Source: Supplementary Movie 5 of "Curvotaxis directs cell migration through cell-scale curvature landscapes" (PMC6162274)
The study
The authors make very smooth surfaces shaped like a regular array of hills and valleys, copy them in PDMS, coat them with fibronectin, and test whether and how adherent cells respond to curvature at the scale of a cell.

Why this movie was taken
It is part of the live imaging of cells on the S3/30 surface (3 µm amplitude, 30 µm period). One untreated mouse mesenchymal stem cell is tracked over a long recording. The topography is drawn as a colour gradient from blue (concave) to yellow (convex); it is a map of the surface, not a cell signal. The cell appears whitish; by the methods, live cells were stained with CellTracker Red and tracked on maximum projections of confocal stacks. Coloured lines are tracks; the supplement does not explain their colours. The printed clock runs from 30 to 1170 min over 77 frames (about 15 min per frame, calculated). Scale bar 50 µm.

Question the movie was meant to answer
Where does the tracked cell sit and move relative to concave and convex areas, and does that relation stay the same throughout the recording?

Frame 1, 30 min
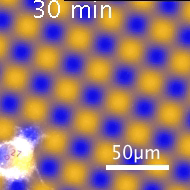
The system is a single mouse mesenchymal stem cell crawling on fibronectin-coated PDMS, where smooth hills and valleys repeat every 30 µm, about the scale of the cell itself. In adherent cells generally, integrins grip fibronectin, actin polymerization extends the front, and actomyosin contraction pulls the body forward and releases the rear. The nucleus, the largest and stiffest organelle, is mechanically linked to this cytoskeleton. On much larger convex spheres, human mesenchymal stem cells press stress fibres into the nucleus and deform it [PMC5323878]; a concave area could relieve that load. With the chemistry intended to be uniform, the experiment asks whether curvature alone biases where the cell rests and moves.

At 30 min the cell is attached and putting out protrusions, but its body is still compact and bright with CellTracker, probably because it is thick and only partly spread. The visible part, cut off by the field edge, is roughly one period across and covers a convex area and the neighbouring concave one. A dim oval about 17 µm across around the marker is probably the nucleus, which takes up less CellTracker; it straddles the edge of a concave area. A thin, ragged protrusion covers another concave area, and fine processes, either filopodia or retraction fibres, reach outward. One moment cannot show a preference, and no nucleus is separately labelled.

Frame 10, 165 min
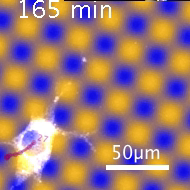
The cell has taken a step roughly one surface period long, and it reached ahead before its body moved. Between 60 and 120 min two thin processes lengthened from its front, so these are growing protrusions rather than retraction fibres; they run along slopes and over convex areas, probably testing fibronectin adhesion there. Meanwhile the tracked point hardly moved until about 105 min. It then advanced about 24 µm by 165 min, mostly after 120 min, as the thick cytoplasm filled the concave area that the ragged front had already covered. Probably adhesions at the front matured and actomyosin contraction pulled the body forward.

The CellTracker-poor oval, probably the nucleus, began at the edge of one concave area, crossed the flank of a convex one around 120–135 min, and now partly overlies the next concave area, its centre still about 8 µm from the lowest point. That fits concave-to-concave movement, but one step could be chance.

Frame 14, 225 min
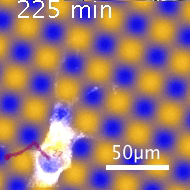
The cell has moved its nucleus from one concave area into another, even though it is pulled out between opposing ends. From 165 to 225 min the nucleus, still seen as a CellTracker-poor oval, turned sharply and slid steadily across the saddle between two convex areas. It now lies almost centred in the neighbouring concave area, having only partly overlapped the previous one. Cytoplasm filled this concave area by about 195 min, before most of the nucleus arrived, while the cell edge withdrew from the previous one.

At the opposite end, one process broadened into a thin lamella over a third concave area, while the side process shortened. The earlier note called these processes the front, but the nucleus moved away from the broadened one, so protrusion alone does not set its course. Probably unequal actomyosin pull between the ends moved it, with curvature favouring the low-lying site. Ordinary turning remains possible, but a second arrival in a concave area strengthens the case.

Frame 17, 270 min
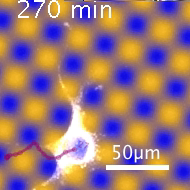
The cell has carried its nucleus into a third concave area, so the low-lying site at 225 min was a brief stop rather than a trap. The nucleus left almost at once, straddled the saddle and convex flank at 240 and 255 min, and by 270 min nearly fills the next concave area. The tracked point kept a steady pace of about 0.5 µm/min, so it shows no pause on the saddle at this sampling.

Protrusion led again: the short side process, which I had read as losing ground, spread as a thin lamella into that concave area by 240–255 min, and thick cytoplasm then filled it. Meanwhile the lamella over the other concave area collapsed into a narrow process, and the opposite end thinned to a trailing tail. Probably adhesions held at the new front while actomyosin contraction emptied the other ends. Because one concave lamella was abandoned, concavity does not by itself choose the direction; it may instead favour where the nucleus settles.

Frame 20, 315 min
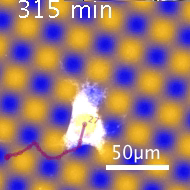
The cell has driven its nucleus onto a convex area, so curvature does not bar it from high ground. The nucleus lingered in the concave area through 300 min, the tracked point creeping at about 0.2 µm/min. By 315 min this point had jumped roughly 16 µm, about 1 µm/min, and the CellTracker-poor oval lies almost centred on the convex area.

Protrusion led again. From 285 min a lamella spread over the concave area diagonally beyond this hill, where only a narrow process had bordered it, so calling that side abandoned was probably premature. Meanwhile the trailing tail thinned to a thread and disappeared by 300 min, and the long thin process retracted. The rear then withdrew, leaving an arc-shaped edge between two corners. Probably losing the tail's anchorage let actomyosin contraction pull the nucleus toward the new front.

The slow stay and fast departure fit a concave resting preference, but tail release alone could explain the jump. Whether the nucleus stops here is the next test.

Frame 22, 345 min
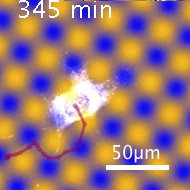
The cell has pulled its nucleus off the hill, but has not yet settled it in a concave area. The tracked point moved about 14 µm by 330 min, keeping the previous fast pace, then only about 3 µm by 345 min. The convex area was therefore a crossing, and the slowdown comes on the saddle between two concave areas and two hills. The nuclear outline is now hard to tell from mottled CellTracker, so its position rests mainly on the track.

The rear corners withdrew by 330 min as a new lobe spread sideways into one concave area. By 345 min the cell is stretched between this lobe and its earlier front in the opposite concave area, its edges drawn inward over both hills, and a thin fibre, probably a retraction fibre, trails from the lobe. Opposing adhesions are probably now balancing actomyosin pull. That could stall the nucleus without curvature holding it, so slow movement alone does not demonstrate a concave preference. Ragged protrusions toward two further concave areas leave its next course open.

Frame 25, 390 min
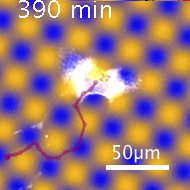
The cell has shifted out of its tug-of-war, paused its nucleus over a concave area, and then carried it up toward the next hill. From 345 to 360 min the lobe in the old concave area thinned; by 375 min it was a narrow tail, and by 390 min only a faint thread joins the body to a remnant left behind, so most of the tail's hold has gone but it is not severed. Meanwhile the two ragged protrusions spread as lamellae toward and over the concave areas on either side of that hill.

The CellTracker-poor oval, clear again, already overlies the concave area at 360 min and is still there at 375 min, its centre shifting only about 4 µm while the tracked point, which sits off-centre on it, moves on at roughly 0.5 µm/min. By 390 min the nucleus has moved about 11 µm onto the flank between valley and hill, and the rear edge has withdrawn into an arc, uncovering most of that valley. Probably the two fronts, pulling together by actomyosin contraction, move the nucleus along their combined direction, uphill. The saddle stall was thus short, and the brief slow stay in the valley fits a weak concave hold that traction then overcame, although two frames cannot exclude chance.

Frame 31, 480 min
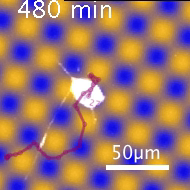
The cell has abandoned its uphill course, brought its nucleus back toward the valley it had just left, and then abruptly rounded up there. Until about 435 min the nucleus lingered on the flank and hill, with lamellae still reaching concave areas on either side. By 450–465 min the CellTracker-poor oval was sliding back over the valley as the once-arched rear edge refilled it. This return began while the cell was still spread, so rounding alone does not explain it; curvature may contribute, but so could rebalanced traction.

Between 465 and 480 min both lamellae withdrew, leaving a compact, angular body over the concave area with thin processes, probably retraction fibres. Mitotic rounding is likely, with adhesions dismantled and cortical actomyosin stiffened, but contraction or stress could look similar. Two daughters would decide it.

The thread to the old tail remnants brightened and straightened from about 420 min and still runs from the rounded body at 480 min, so the cell keeps an anchor on ground it crossed hours earlier.

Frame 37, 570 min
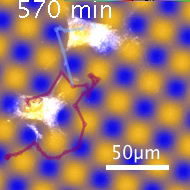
The cell has divided, settling the earlier question: its rounding was mitotic. It stayed compact at 495 min while drifting out of the valley toward a convex area, so the dividing cell was not held in the low site. By 510 min two daughters touch at a narrow junction; one is already spreading, with its nucleus visible as a CellTracker-poor oval, while its sister is still rounded on the hill.

The first daughter's tracked point moved about 45 µm between 495 and 525 min, but more than half of that came with division itself; afterwards it covered about 18 µm in 15 min, no faster than its mother's quickest moves allow. Its nucleus then lingered over a concave area until about 540 min before leaving. The sister respread by 525 min, then reversed toward the old tail thread. Both set off toward sides that had retained fibres, which guide daughter respreading in other cultured cells [PMC7614879], so adhesion memory may rival curvature here.

By 570 min the first daughter's nucleus is on a convex flank. The sister's tracked point is also near high ground, but the dim area on its hill may be thin cytoplasm rather than the nucleus. One daughter's pause fits concave preference; these positions do not, though both cells may be in transit.

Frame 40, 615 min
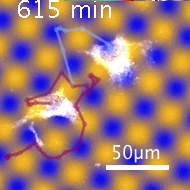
The two daughters now behave differently. One drops its nucleus into a valley and slows; the other leaves a hill after lingering there. At 570 min the first daughter had already laid a thin lamella over the concave area ahead. By 585 min its rear had let go and the tracked point had jumped about 20 µm, leaving the CellTracker-poor nucleus almost centred there. It then only crept, although by 615 min it is off-centre, following a new lamella that spread from 600 min over the next concave area. Fast entry and slow residence fit a concave resting preference, though relaxation after rear release could also slow it.

The sister's tracked point stayed on the hill flank until about 600 min, then moved back toward the division site. Its nucleus now lies on a saddle, its rear narrowing to a tail, so high ground may also be a stopping place. CellTracker-dim cytoplasm remains on that hill without the nucleus, so dimness alone does not show that a nucleus sits on high ground.

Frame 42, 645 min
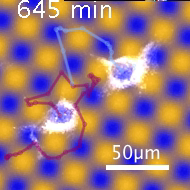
Both daughters have now carried their nuclei across saddles into concave areas, following different routes. In each, cytoplasm led. The first daughter's lamella already covered its valley at 615 min and thickened by 630 min, while the nucleus was still on the saddle and the rear edge was clearing the previous valley. The sister's arched edge, stretched over part of its valley, filled it as the nucleus slid in. Both tracked points sped up after 630 min, to about 0.8 and 0.5 µm/min, and both CellTracker-poor nuclei are now nearly centred, although the map showing through the dim regions may sharpen that impression.

Probably actomyosin contraction toward new adhesions moved each nucleus, with curvature easing its descent. The sister's tail has largely withdrawn, leaving a compact body, so rear release could also explain its advance. Two cells without visible contact arriving together strengthens the concave preference, but residence is untested: the first daughter is already broadening a lobe over another concave area.

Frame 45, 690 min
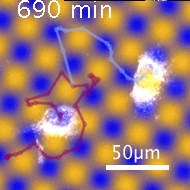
The two daughters now give opposite answers to the residence test: the sister keeps its nucleus in its valley, while the first daughter pulls its nucleus out and up a hill. The sister's tracked point barely moves for 45 min, and its CellTracker-poor nucleus stays over the concave area as cytoplasm spreads modestly toward the neighbouring valley. That is the longest valley stay since division and fits a concave resting preference, but the cell is compact without large opposing lamellae, so weak traction could also explain it.

The first daughter never paused, its tracked point holding about 0.5 µm/min. It released its upper tail by 660 min and a second rear process by 675 min, while a new lamella spread over another concave area. With fronts now in valleys on either side of a hill, actomyosin probably draws the nucleus between them onto its flank, as in the mother at 390 min. Part of the large dim region may be thin cytoplasm over the hill, so the nuclear position is approximate.

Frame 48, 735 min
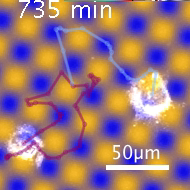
Both daughters have pulled their nuclei out of earlier positions, so the sister's valley stay was a pause rather than a trap. Its lamella covered the next valley by 705 min. Its tracked point then accelerated from about 0.4 to 1.1 µm/min, crossing the saddle by 720 min as the rear let go of the hill. By 735 min the point has reached the valley's far edge; the nucleus is hard to separate from thin cytoplasm. The cell also abuts an old tail remnant, which might be guiding it.

The first daughter remained stretched between two valleys until 720 min, its CellTracker-poor nucleus creeping along the hill's edge toward the upper one. That end then released, and the tracked point jumped about 17 µm across the hill toward the lower valley, on whose slope the nucleus now appears. Probably the surviving front's actomyosin pull won, so rear release rivals curvature as the cause. The smaller oval at 705–720 min suggests that most of the dim area at 690 min was thin cytoplasm over the hill.

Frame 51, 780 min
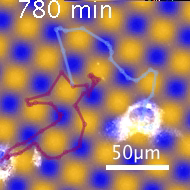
The first daughter completes its move off the hill and rests its nucleus over the valley for about half an hour without being held there. By 750 min the CellTracker-poor oval, now sharply outlined by thick cytoplasm, lies over the concave area as the rear leaves the hill. Its centre stays within about 7 µm of the valley centre at 750, 765 and 780 min, nearly coinciding with it at 765 min. It slows from about 10 µm in the entry interval to 7 and then 5 µm per 15 min. By 780 min it is off-centre toward the next hill, so this is a slow passage: it fits a concave resting preference, but the nucleus never stops.

Protrusion led: a thin lamella reached one valley beside that hill by 750 min, and another spread toward the valley on its other side by 765–780 min. The edge between them arches over the hill. Probably adhesions on both sides share the actomyosin pull, which could itself slow the nucleus, as at 390 and 690 min.

The sister left its valley by 765 min, retracing the mother's first route in reverse. A residual trail could guide it, but so could chance. It leaves the tail remnant behind, and the field edge now hides too much to place its nucleus.

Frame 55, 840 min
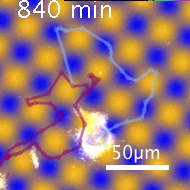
The first daughter resolves its two-front pull by dropping one front, and its nucleus goes from valley to valley rather than up the hill between the fronts. By 795 min the lamella had withdrawn from one concave area while the other thickened over its own, and the CellTracker-poor nucleus was already on the saddle. The tracked point covered about 12 µm in that interval, then slowed to roughly 0.5–0.6 µm/min while the nucleus lay nearly centred in the valley at 810 and 825 min. Probably actomyosin pulled the cell toward the surviving adhesions, and curvature may have favoured the brief slowdown.

By 825 min new protrusions reached over a hill and toward the next valley. By 840 min the nucleus had moved onto the saddle between the valleys as the rear uncovered the one it left, so slowing again falls short of trapping. The hill-covering lamella shows that protrusions also use convex ground.

The sister has largely left the field, so it no longer tests the preference.

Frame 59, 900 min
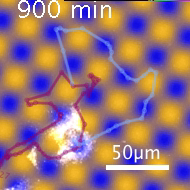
The first daughter completes its saddle crossing and holds its nucleus in a valley, its clearest stay so far. By 855 min most of the CellTracker-poor nucleus overlay the concave area, and at 870 and 885 min it was almost centred there. The tracked point, partly hidden by the older track, appears to advance little after entry.

The rest of the cell was not quiet. It withdrew from most of the upper hill, and a faint lamella toward a lower valley came and went. From 870 min a new lamella spread over the concave area where the sister had paused, thickening behind its edge, while another reached over the hill beside it. Because the nucleus stayed put during this remodelling, the pause fits a concave resting preference better than inactivity does, though balanced actomyosin pull could also stall it.

By 900 min thick cytoplasm has left the valley's far side, and the nucleus may be shifting toward the new fronts, although thin cytoplasm blurs its outline.

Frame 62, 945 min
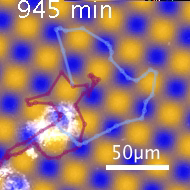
The first daughter ends its valley stay by carrying its nucleus over a saddle into the next concave area, the one where its sister had paused. This supports the suspected departure at 900 min. By 915 min the CellTracker-poor oval lay on the saddle as cytoplasm thinned over the old valley; by 945 min that valley is bare and the nucleus is nearly centred in the new one. The tracked point advanced about 25 µm, without an obvious stop on the saddle.

The lamella present there since 870 min probably provided the adhesions against which actomyosin pulled. Curvature may favour the destination, but this early foothold and rear release could suffice. The body spread across the adjoining hill by 930 min, then partly withdrew, while another lamella reached a neighbouring valley by 945 min. The cell therefore used convex ground even as its nucleus took the saddle.

A cell at the field edge keeps its apparent nucleus over a concave area from 915 min. It is probably the sister, because cytoplasm can be followed along that edge from where she slipped out of view to where this cell comes back in, but her track had ended.

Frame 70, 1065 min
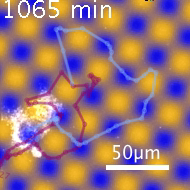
The first daughter makes its longest valley stay yet, then moves its nucleus quickly into the next concave area. The tracked points bunch together and the CellTracker-poor oval stays over the concave area from 945 through 1035 min, its centre within about 6 µm of the valley centre and shifting only about 1 µm per 15 min between 960 and 1020 min. Meanwhile the cell withdraws from the hill below and thickens over the saddle toward the next valley, so the nucleus rests while the cytoplasm remodels.

By 1050 min that cytoplasm has filled much of the next valley and spread over the hill above; the nuclear outline is unclear. By 1065 min the nucleus appears nearly centred there, the tracked point having jumped at least 18 µm, while most of the old valley is uncovered. Probably new adhesions and rear release let actomyosin pull the nucleus across. The long rest and rapid transfer support a concave resting preference, though balanced traction or an older cell trail could contribute.

A separate cell entering from the opposite edge has its nucleus over a valley at 990 min and on the saddle beside it by 1005 min, before it leaves view.

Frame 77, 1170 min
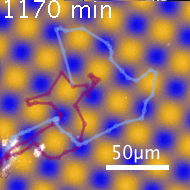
The first daughter rests its nucleus briefly in the new valley, then leaves toward the field edge. At 1080 and 1095 min the CellTracker-poor oval is sharp and still mostly over the concave area, confirming the 1065 min arrival, while the cell clears the hill above and spreads a lamella over another valley. By 1110 min that lamella has gone and the nucleus appears to be sliding onto the valley's far slope. Contraction toward adhesions now out of view probably pulled it, so a lamella on concave ground again failed to set the course. By 1140 min the valley is bare; only the rear remains afterward, thinning across the saddle and hill to strands. The track heads toward a valley at the field edge, but the nucleus can no longer be placed.

Across the recording, the relation changed. The mother's nucleus lay over the lowest fifth of the surface in 6 of 28 frames, about its share of the area, and in 4 lay over the highest fifth. The first daughter's did so in 26 of 38 and never over the highest fifth, crossing mostly by saddles and flanks. This looks like a fluctuating bias, clearer after division, not a trap; one lineage without a flat control cannot separate curvature fully from traction or old trails.

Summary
A fibronectin-attached mesenchymal stem cell moves by extending lamellae, anchoring them and probably using actomyosin contraction to pull its body and nucleus forward as the rear releases. From 30 to 300 min the mother moved its nucleus, seen as a CellTracker-poor oval, from one concave area toward the next, usually after cytoplasm had reached them. It crossed a hill around 315–330 min, stalled on a saddle at 345 min while stretched between opposing ends, paused in a valley at 360–375 min, and lingered on a hill and its flank until about 435 min. It rounded by 480 min, still tied by a thread to its old tail, and had divided by 510 min. One sister paused in a valley from 645 to 690 min, then largely left the field by 840 min; a cell back at that edge from about 885 min is probably her. The other kept travelling, often stretched between two fronts until one released. Its longest valley stays came late, at about 855–900 min and 945–1035 min, before it left. Throughout, protrusions also spread over hills, so front and nucleus need not follow the same curvature.

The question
The movie answers partly. Nuclei often lingered in concave areas (270–300, 645–690 for the sister, 750–780, 855–900, 945–1035 min) and commonly crossed by saddles (240–255, 795, 840, 915 min). The relation was not constant. The mother's nucleus was centred over the lowest fifth of the surface in 6 of 28 frames, no more than that area's share (about 19%), and over the highest fifth in 4. The first daughter's was over the lowest fifth in 26 of 38 frames and never over the highest, more than random placement of the same path would give. Stays were leaky: every valley was left. The result looks like a fluctuating concave bias that is clear only after division, with convex crossings and stops before it. Successive frames are not independent, and one lineage, without a flat control or an independent nuclear label, cannot establish curvature as the cause; field-edge losses and 15 min sampling limit it further.

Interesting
The bias differs between mother and daughter. The mother's nucleus used low ground at chance level, while her daughter's rested there most of the time. Daughter cells may be smaller or pull less hard, so that curvature counts for more, or this may be one lineage's chance history. Fairly sure of the difference, low confidence in a cause; compare many mother–daughter pairs with labelled nuclei and traction measurements.

Relatives reuse sites. The first daughter's late stays were in valleys where its mother (270–300 min) and sister (645–690 min) had paused, and the sister retraced part of the mother's route. Deposited trails or altered fibronectin could rival curvature. The reuse is clear, its cause uncertain; test fresh versus previously crossed surfaces, imaging labelled fibronectin.

Rounding may suspend curvature sensing. The mitotic cell drifted from valley toward hill by 495 min, and both daughters respread toward sides with retained fibres, which guide respreading in other cultured cells [PMC7614879]. Low confidence in the mechanism, from one division; image many divisions with actin and adhesion markers, cutting fibres by laser.

Opposing fronts often preceded slow nuclear movement, and rapid moves often followed release of one end (720–735, 780–795 min). Force balance may set departure times, curvature the resting sites. Moderately sure of the association; combine nuclear labelling and faster imaging with laser release of one end or local myosin inhibition.

